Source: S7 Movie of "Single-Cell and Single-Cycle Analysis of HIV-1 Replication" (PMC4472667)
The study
The authors use live microscopy of individual infected cells, alongside population assays, to measure the timing of late steps in the HIV-1 replication cycle and how they relate to the levels of a host antiviral protein, APOBEC3G (A3G).

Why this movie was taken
It is example 1 of a single human MT4 T cell that stably expresses an mCherry-A3G fusion (red, reports A3G level) and was infected with HIV-1(MA-GFP), a single-cycle, VSV-G-pseudotyped virus with GFP embedded in Gag near the end of matrix (green, reports late viral gene expression). Cells were stuck to an adhesive-coated glass-bottom dish. Panels: GFP upper left, RFP (mCherry) upper right, fluorescence overlay lower right; lower left is captioned fluorescence plus DIC overlay but looks like grey DIC alone in the first and last frames. Images were taken every 2-5 min. The printed clock appears to be hours:minutes, probably after infection, from about 18:19 (last digit blurred) to 36:22. No scale is given.

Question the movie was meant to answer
Do the green and red signals in one infected cell change over time, and if so when, how fast and how are they related?

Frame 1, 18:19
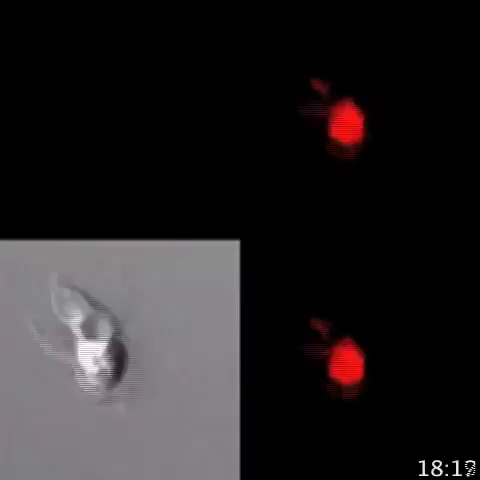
The system is one MT4 T cell carrying two reporters of a contest between host and virus. Its stable mCherry-A3G reports the level of APOBEC3G, a mainly cytoplasmic cytidine deaminase that, from other work, enters budding virions and mutates viral cDNA in the next target cell. HIV-1 counters with Vif, which links A3G to a cullin-5 ubiquitin ligase so that proteasomes destroy it. After the provirus integrates, Tat boosts transcription, and Rev then exports the incompletely spliced RNAs that encode Vif and Gag. MA-GFP therefore marks late expression, while loss of mCherry would be an indirect sign of Vif, assuming this virus makes functional Vif. The movie can test which comes first and how fast each proceeds.

At 18:19 the cell holds abundant A3G and no detectable Gag: mCherry is strong in the cell body, while the GFP panel is dark. In DIC the cell is elongated, with a rounded body and a process carrying a weaker patch of A3G, as expected of a live, polarised T cell; the striped double edges are frame blending, not extra structures. Infection is probably still before substantial Vif and Gag synthesis, although GFP below the display threshold would look the same, and darkness alone cannot show that the provirus is silent.

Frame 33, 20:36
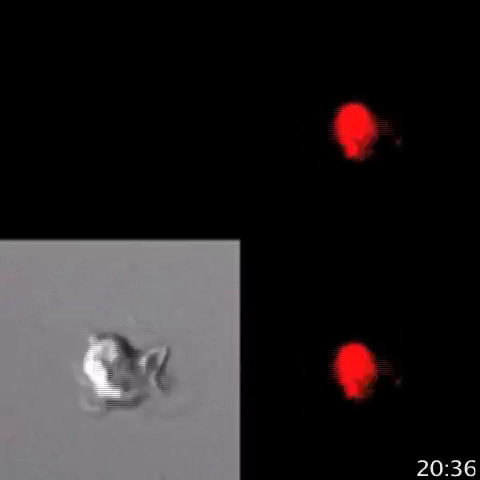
Over these two and a quarter hours the cell keeps its A3G and still makes no detectable Gag: mCherry-A3G stays strong throughout the cell body and GFP remains dark. If Vif is already being made, it has not yet visibly outpaced A3G synthesis, though mCherry looks close to display saturation, so a modest early loss could be hidden.

Around 19:05 the A3G signal briefly shows darker areas, then fills in again by about 19:26. Such quick recovery argues against degradation; a focal plane passing through the nucleus or vesicles, which largely exclude this cytoplasmic protein, is more likely.

Meanwhile the T cell stays motile, pulling in its long process and repeatedly putting out new ones in different directions while its body remains nearly in place. Actin-driven protrusion with the adhesive holding the body probably explains this. The newest process carries little A3G signal, perhaps because it is thin. So far infection has no obvious effect on the cell's behaviour.

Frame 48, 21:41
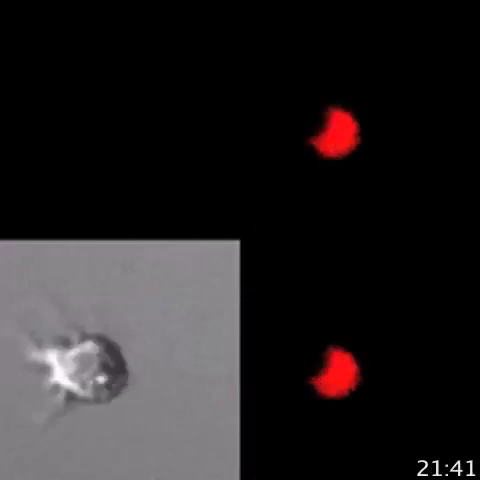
The T cell turns its front round to the other side of the body, and its A3G is rearranged with no clear sign of being destroyed. At 20:40 a broad, thin sheet, probably an actin-driven lamellipodium, spreads from the same side as the earlier process, and A3G bulges into its base. The protrusions then move round the body in steps, at 20:49, 20:58 and 21:06, and by 21:15 they lie nearly opposite the sheet, where they mainly remain through 21:41.

From 21:15 mCherry-A3G leaves a dark notch on this newly protruding side, deepest near 21:24 and partly filled by 21:41, so the protein forms a crescent toward the far side. A rounded body lies near the notch in DIC, probably the nucleus, which largely excludes A3G. Other migrating leukocytes usually carry the nucleus forward (PMC12307229), with much of the cytoplasm behind it, which would fit, though a focus change could contribute.

The crescent stays near saturation, so Vif has caused no obvious bulk loss, and Gag-linked GFP is still undetectable.

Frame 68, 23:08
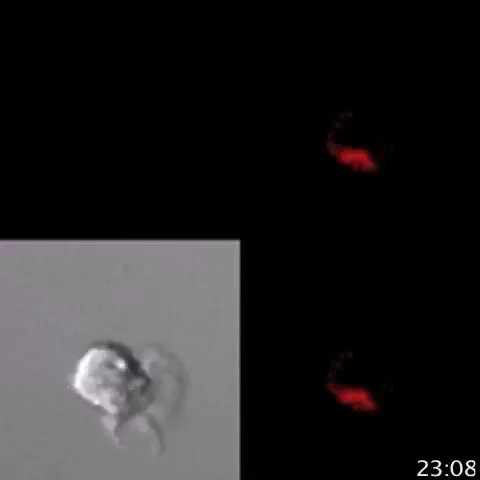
The cell's detectable A3G falls sharply near the end of this interval, but too fast for Vif-driven turnover to be the main cause. mCherry-A3G fills much of the body until 22:50, dips and recovers on the way (22:42-22:50), then drops to about a third of its total by 22:59, within nine minutes. By 23:08 only a dimmer crescent and a faint rim remain, around a dark area that is probably the nucleus. Redistribution alone would not readily dim the crescent, which is no longer near saturation. In HeLa sensor cells, infection lowered A3G with a half-time of about 4.6 hours (PMC11915839), so a step this abrupt more likely reflects focus or cell position, exaggerated by a display that hides weak signal; some underlying degradation is possible. Only sustained loss would favour it. Gag remains undetectable, so any Vif effect would precede visible GFP.

Meanwhile the T cell repolarises, its protrusions swinging round the body to nearly the opposite side from 22:24. At 22:24 and 22:37 the A3G-poor region faces the protrusions, but at 23:08 the crescent lies near their base. My earlier nucleus-forward layout is therefore not stable. Continued protrusion argues against cell death or lysis as the cause of the A3G drop.

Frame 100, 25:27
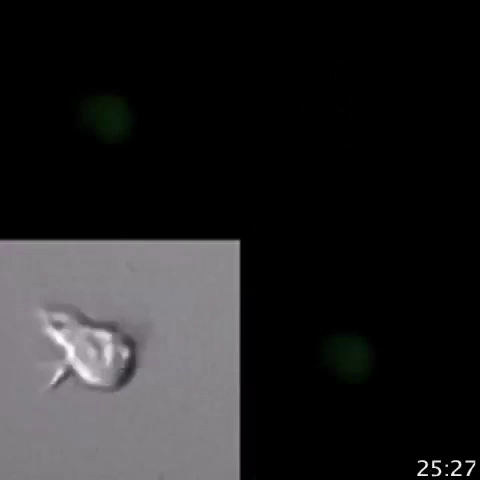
The cell loses its A3G as Gag first becomes detectable, close to the order expected if one burst of Rev-dependent expression delivers both Vif and Gag. mCherry-A3G recovers only partly from the 23:08 drop: its total reaches about two thirds of the 22:50 level by 23:25, dips again by 23:51, and regains about three quarters at 24:00, as a bright ring around what is probably the nucleus. The drop was therefore at least partly focus or cell position, though the incomplete rebound allows for some degradation already under way. The lasting fall follows: A3G halves by 24:08, leaves only faint patches from 24:17 to 24:39, and is undetectable from 24:43, some 45 minutes after the last bright image. Because the display hides weak signal, the true decline was probably slower and some A3G may remain.

MA-GFP shows a first barely perceptible trace at about 24:00, while the A3G ring is still bright, then rises about fivefold between 24:43 and 25:27, diffuse through the cell body as expected of mostly unassembled Gag. The trace is not spill-over from mCherry, since the GFP panel was dark when A3G was brighter. Final A3G loss thus follows the first Gag signal but precedes most Gag accumulation. Vif acts catalytically, whereas Gag must accumulate and its GFP mature.

The T cell keeps extending and retracting processes, which argues against lysis; photobleaching alone would hardly begin so abruptly after hours of strong signal.

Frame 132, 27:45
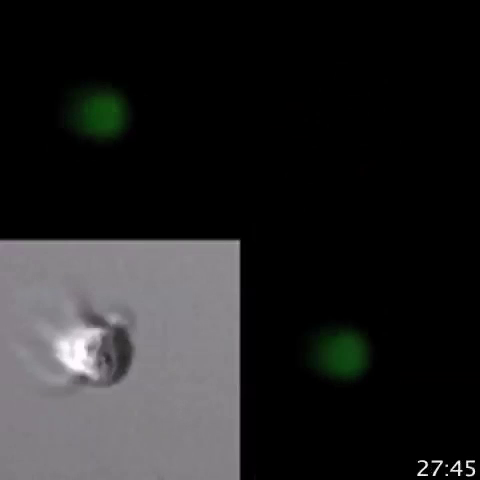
The infected cell is now in sustained late gene expression, accumulating Gag while its A3G stays suppressed. MA-GFP brightens several-fold by eye between 25:27 and 27:45, as expected if Rev-exported Gag RNA is translated faster than Gag leaves or is degraded. The rise is uneven: GFP dims at 26:36 when the cell stretches out and recovers as it rounds up, so part of the change probably reflects cell thickness and focus. Gag remains diffuse, with no assembly sites resolved at the membrane, though individual budding particles would probably be too faint to see here.

mCherry-A3G stays undetectable for the whole interval, unlike the quickly reversed drop at 23:08. Because GFP shows the same cell body is still in view, focus cannot readily explain this; Vif-driven turnover outpacing new A3G synthesis fits best.

The T cell still alternates between rounding and protruding, sending out looped, thin-edged extensions at 26:36 that contain little GFP, then others on different sides. High Gag output has not yet visibly impaired its motility.

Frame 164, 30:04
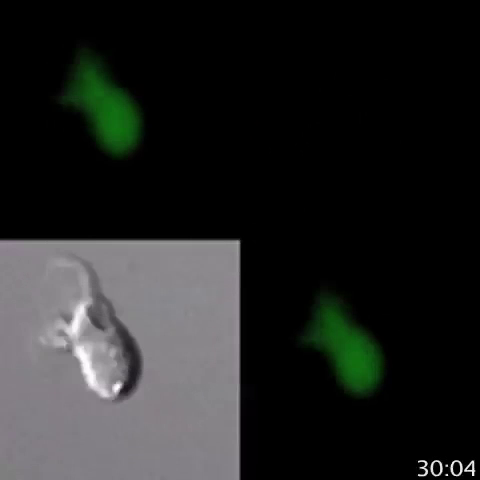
The infected cell goes on accumulating Gag, and now the gain is hard to attribute to cell shape alone. MA-GFP summed over the whole cell climbs about 2.6-fold between 27:45 and 30:04, rising even at 28:07 when the spread body looks slightly dimmer. The core brightens most when the cell rounds up at 29:25, then dims as it lengthens at 29:38-29:43 while the whole-cell signal stays nearly the same. Shape therefore redistributes the light, whereas the climb probably reflects continued translation outpacing loss by turnover or budding. A shift in focus could still contribute.

Gag also now shows in the bases of protrusions, along a narrowing extension at 29:16 and in a broad lobe with a side branch at 30:04. Cytoplasm filling these thicker regions explains this without directed Gag transport, and no bright assembly patches are resolved.

The T cell keeps its main protrusions at one end from 28:07 to 29:16, then collapses into a near-sphere by 29:25, sends processes from the adjoining flank at 29:25-29:34, and within minutes stretches out again toward the former end. Polarity is thus steadier than before but not fixed. mCherry-A3G remains undetectable, so its suppression has lasted about five hours, consistent with continuing Vif activity.

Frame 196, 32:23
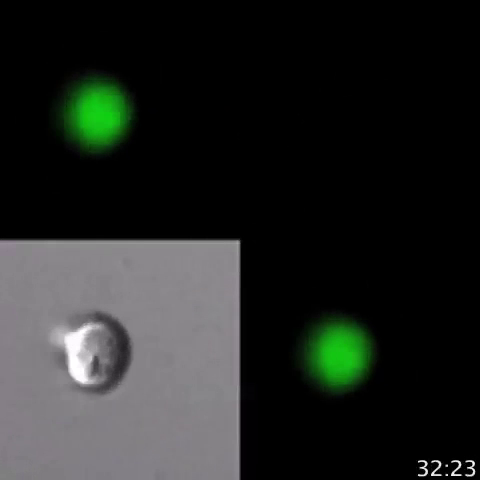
The infected T cell gathers into a compact sphere, and its Gag signal reaches the brightest level so far. Its long extension swings round the body to a neighbouring side by 30:39 and is drawn in by 30:48. Processes still re-form at 31:14 and 31:35, but by 32:01 and 32:23 only short, blurred stubs remain. The steadier polarity I noted earlier was therefore temporary.

Between 30:39 and 31:14 the body shows one or more large, rounded, dark-centred structures in DIC, and MA-GFP is weaker over one at 30:39 and beside another at 30:48. They exclude some Gag, as the nucleus, vacuoles or macropinosomes would; they are no longer distinct by 31:27, so they do not by themselves show lasting stress.

Whole-cell MA-GFP rises modestly until 31:35, then jumps by about a third by 32:01 and stays high. Rounding and focus probably contribute to a step within 26 minutes. However, the compact cell at 30:52 was clearly dimmer, so continued Gag synthesis probably adds to it. Apart from those hollows, Gag remains diffuse.

Rounding should also concentrate any remaining mCherry-A3G, yet none is detectable, which strengthens the case for sustained A3G suppression. The rounding could be another pause in motility, mitotic entry or early virus-induced damage. The retained GFP and smooth outline argue against lysis so far, and only persistent rounding would suggest decline.

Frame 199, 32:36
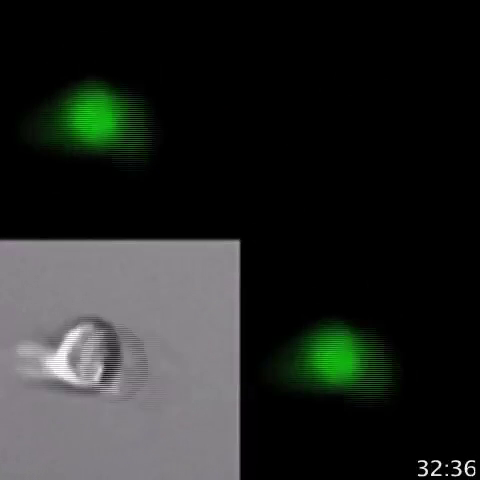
The infected T cell breaks out of its compact state and polarises again, so the rounding was probably a pause in motility and not the start of decline. Mitosis also looks less likely, since the cell re-extends without any visible division. By 32:32 the body has become a teardrop, drawn toward a pair of soft-focus processes that probably lie above or below the focal plane. Renewed actin-driven protrusion fits this speed. At 32:36 a second, striped outline appears on the opposite side; because it blends two time points, it suggests the body is starting to shift or spread that way, but does not establish a new protrusion.

MA-GFP extends faintly into the base of the processes, as diffuse Gag would when cytoplasm flows in. The apparent dimming of the body at 32:36 comes from that blending: the signal summed over the whole cell stays within about five percent of its 32:23 level while the cell changes shape. Gag is thus being redistributed with the cytoplasm, with no sign of loss. mCherry-A3G remains undetectable.

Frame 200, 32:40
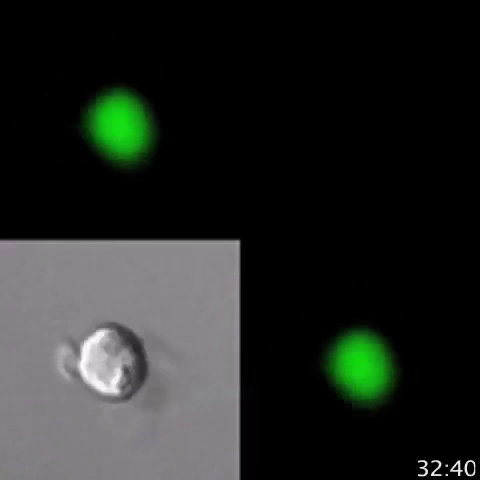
The infected T cell abandons its extension within minutes and contracts back into a compact oval, so its polarisation at 32:32 was only brief. The body moves away from the side where the paired processes were, leaving a short, looped remnant there, and the faint Gag signal at their base is gone. Actomyosin contraction pulling cytoplasm back into the body probably explains this, although loosened attachment could also let the body shift. The new oval sits where the second outline lay at 32:36, so that outline was the body's next position and not a spreading edge.

MA-GFP is bright again across the whole body. Recovery this fast reflects the end of frame blending and a thicker cell, not a burst of Gag synthesis. The smooth border and retained Gag argue against lysis, but repeated rounding makes declining motility worth watching for. mCherry-A3G is still undetectable even in the compact cell, so its suppression holds.

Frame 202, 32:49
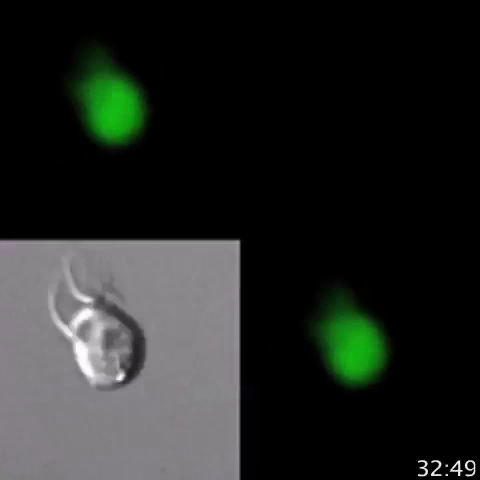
The infected T cell re-polarises within nine minutes, so the contraction at 32:40 was another brief pause and motility is not yet clearly declining. By 32:49 two long, curved processes extend from one end, the body shifts slightly toward them, and the looped remnant beside the body is gone, either retracted or absorbed into the new front. Actin polymerisation probably drives this protrusion, with contraction and adhesion to the dish setting how long each attempt lasts.

MA-GFP enters a faint lobe at the base of the processes, partly between and beside them. The curved lines may therefore be edges or folds of a thin, cytoplasm-filled sheet and not just separate filaments. The body dims as it lengthens, again fitting a thinner light path or focus change better than Gag loss, which would hardly be so fast. Gag remains diffuse, with no assembly patches resolved.

mCherry-A3G is still undetectable, so A3G suppression appears unaffected by these shape changes.

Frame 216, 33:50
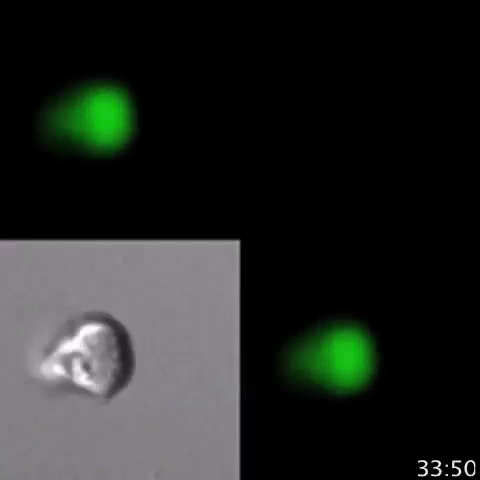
The infected T cell completes another cycle of protrusion, collapse and repolarisation, carrying Gag-filled cytoplasm with it. By 32:58 the front has become a rounded lobe joined to a slimmer body by a narrow neck. MA-GFP fills the lobe, supporting the view that the curved lines at 32:49 were edges of one sheet-like extension. The dumbbell shape is not cell division, because the lobe shrinks to a ragged process by 33:11 and is largely withdrawn by 33:19, probably through actomyosin contraction.

Gag signal is strongest in the compact cell at 33:28 and 33:41, then dims within nine minutes as a broad new protrusion emerges from a different side at 33:50. That quick reversal points to cell thickness or focus. Yet the whole-cell signal at 33:32-33:41 is about a fifth above that of the similarly compact cell at 32:40, even though its core now reaches the display limit, so Gag has probably kept accumulating over this hour; focus could account for part of it. Choosing a new front after over 15 minutes of rounding shows that motility persists. mCherry-A3G stays undetectable even in the compact cell, so its suppression continues.

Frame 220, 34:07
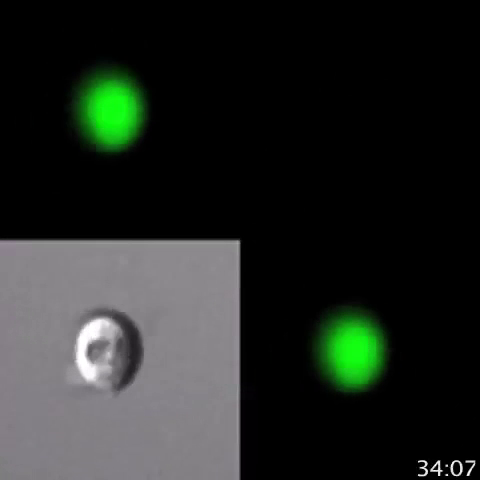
The infected T cell abandons its newest front and rounds up again, pulling the Gag-filled cytoplasm back into its body. The broad protrusion of 33:50 is withdrawn by 33:59, within about nine minutes; the 33:54 view mostly repeats the earlier image and cannot narrow this further. Actomyosin contraction or failed adhesion at the front could explain so fast a collapse. Faint, blurred processes linger at 33:59, and by 34:07 little more than a small stub remains beside the oval body, which has shifted slightly away from the withdrawn front.

MA-GFP loses its dim lobe as the body brightens, first at 33:59 and further by 34:07. Gathering cytoplasm into a thicker cell best explains the first step. The later gain, after most of the retraction, probably reflects further rounding or focus, since a few minutes is short for much new Gag. Gag stays diffuse, and its retention argues against membrane rupture.

mCherry-A3G remains undetectable in this compact cell, so A3G has not visibly recovered.

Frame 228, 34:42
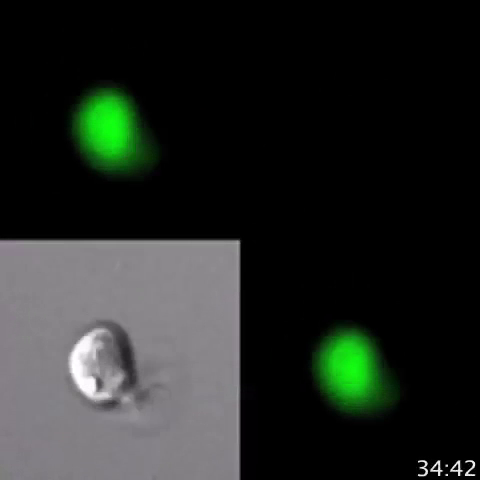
The infected T cell breaks its rounded pause and tries two fronts in succession, at nearly opposite ends. By 34:20 curved processes and a dim Gag-filled lobe extend from one end. By 34:25 they have largely collapsed to a blurred stub, and by 34:42 a new lobe with thin, soft-focus processes has formed at the other end, while the body shifts only slightly. Front-back polarity is therefore unstable. Actin assembly can still build a front within minutes, but the front probably fails to gain lasting adhesion or is overpowered by contraction.

MA-GFP in the body dims at 34:20 and recovers after the collapse, again tracking shape or focus. At 34:42 the body stays bright despite the new lobe, probably because most cytoplasm remains in the compact part; this alone does not show new Gag synthesis. Gag remains diffuse and mCherry-A3G undetectable, so A3G suppression continues in a cell that is still motile and shows no sign of lysis.

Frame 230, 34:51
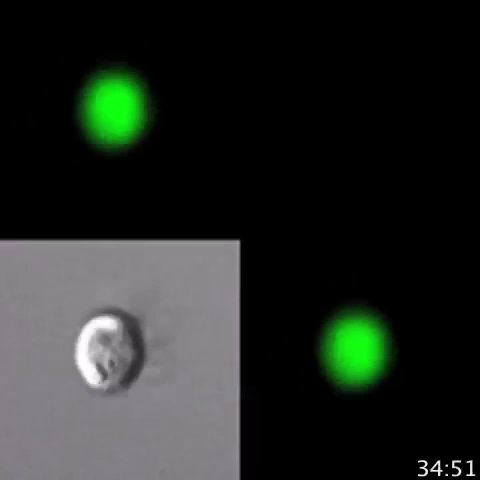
The infected T cell gives up its second front as quickly as the first, drawing the Gag-filled lobe back into a compact, nearly round body by 34:51. The body also shifts by about a fifth of its length, partly sideways and partly away from the withdrawn front, instead of being pulled toward it. The lobe therefore probably never gained enough grip to drag the cell forward; actomyosin contraction, rebound from other attachments or loosened adhesion could each produce the shift. Faint, blurred shadows now lie along an adjacent side, perhaps thin processes outside the focal plane, so protrusive activity may not have stopped. The 34:46 view blends the two positions and does not capture a separate intermediate shape.

MA-GFP fills the rounded body evenly and its bright core broadens, as expected when the lobe's cytoplasm is gathered into a thicker cell; nine minutes is too short to credit new Gag. mCherry-A3G remains undetectable, and the smooth border still argues against lysis.

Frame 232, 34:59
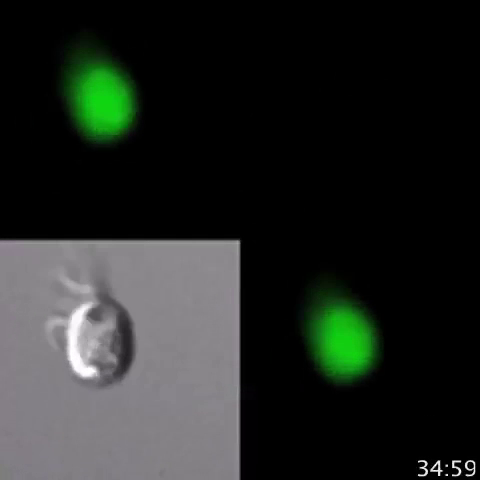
The infected T cell ends its pause within eight minutes and builds another front, so the protrusive machinery has not run down. By 34:59 several curved, soft-focus processes extend from one end and the neighbouring flank. They lie largely opposite the faint shadows seen at 34:51, which are gone, so those were probably short-lived processes and not the start of this front. New actin assembly on the other side probably drives the switch. The body shifts slightly toward the new processes, unlike its recoil at 34:51, which could mean some traction this time, though the step is too small to show a firm grip.

MA-GFP spreads as a dim, blurred lobe beyond the sharp body edge toward the processes, so Gag-containing cytoplasm probably fills their base, out of the focal plane. The body dims at the same time, again fitting redistribution, thinning or focus better than Gag loss. mCherry-A3G remains undetectable.

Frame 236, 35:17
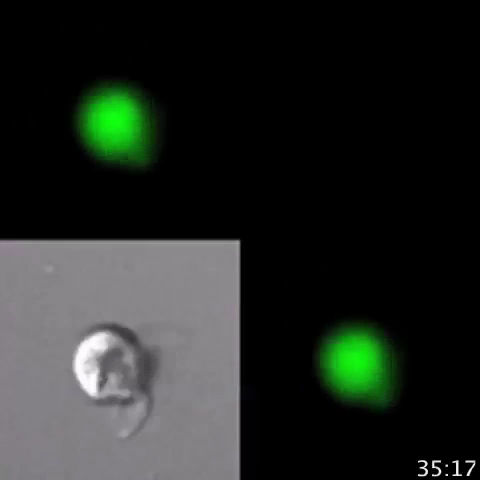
The infected T cell completes its front and then reverses polarity within about nine minutes. By 35:08 the soft-focus processes have become a rounded lobe joined to the body by a narrow neck. MA-GFP extends into this region, which supports the earlier inference that Gag-containing cytoplasm filled their base. By 35:17 the lobe is gone, the body is nearly round, and a thin, curved process extends from the opposite end. The body has shifted away from the old front and toward the new one, so any traction suggested at 34:59 did not last. Actomyosin contraction probably withdrew the lobe while actin assembly built the new process, though loosened adhesion could also explain the shift.

MA-GFP brightens by 35:08 while the lobe is still out, so rounding cannot explain that step; a focus change is likelier than rapid Gag synthesis. At 35:17 a dim shoulder of Gag marks the new process's base. mCherry-A3G stays undetectable, and the intact, Gag-filled body argues against lysis.

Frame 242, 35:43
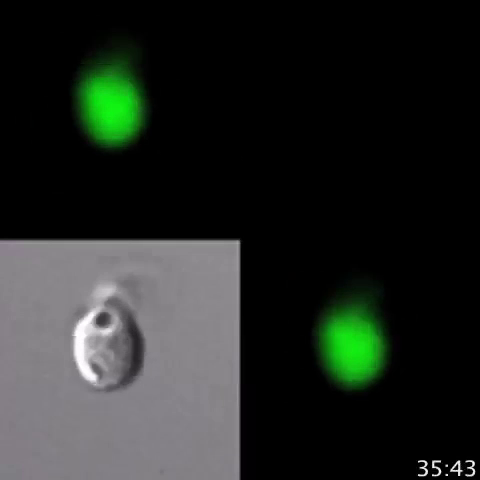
The infected T cell changes front again, then builds two fronts in succession on much the same side. The curved process of 35:17 is gone by 35:25, and a blurred front with a dim MA-GFP lobe extends from a neighbouring side, roughly a quarter-turn round the body. By 35:34 most of it has collapsed, leaving a stub and a small loop on the flank. By 35:43 another front grows near the stub, perhaps because some actin machinery or adhesion persisted there.

Gag signal is broadest and brightest in the compact cell at 35:34, then dims as cytoplasm enters the new lobe, which mainly tracks shape or focus. The compact cell is nonetheless about a tenth brighter in total than at 34:51, so slow net Gag gain may continue, although part of its core exceeds the display range.

A round, dark-centred structure near the front's base is hinted at by 35:34 and sharp by 35:43. A similar hollow lay at the base of the front at 34:59, and that recurrence with protrusion favours a membrane fold at the neck or a macropinosome over a lasting vacuole; an enlarging, persistent vacuole could signal stress, but this structure has not lasted between fronts. The intact border and retained Gag argue against lysis, and mCherry-A3G remains undetectable.

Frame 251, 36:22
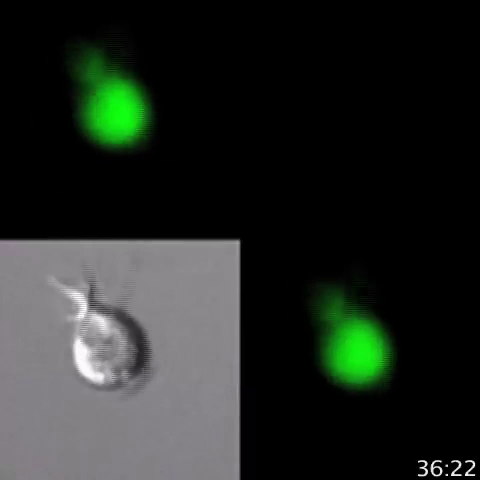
The infected T cell withdraws one front and rebuilds another at much the same end, so it is still protrusive when the movie ends. By 35:56 it is a compact oval with a faint stub. A blurred front returns by 36:04, swings toward the neighbouring flank by 36:09, and by 36:22 has narrowed into a sharp, branched process, probably through partial retraction or a move into focus.

The sharp dark-centred structure is gone by 35:56, along with the old front. This argues against a lasting stress vacuole and favours a fold at the protrusion's neck, though a macropinosome or focus change remains possible.

MA-GFP brightens in the compact body and then fills the new process's base, again following cytoplasm, thickness or focus. Its whole-cell total changes little here, but is about half as high again as at 32:23, so Gag has probably gone on accumulating. mCherry-A3G remains undetectable, more than eleven and a half hours after it was last seen. Overall, A3G falls as Gag first becomes visible, then stays suppressed through hours of Gag accumulation without visible lysis. This fits Vif action, but without a Vif-deficient control the movie cannot prove it.

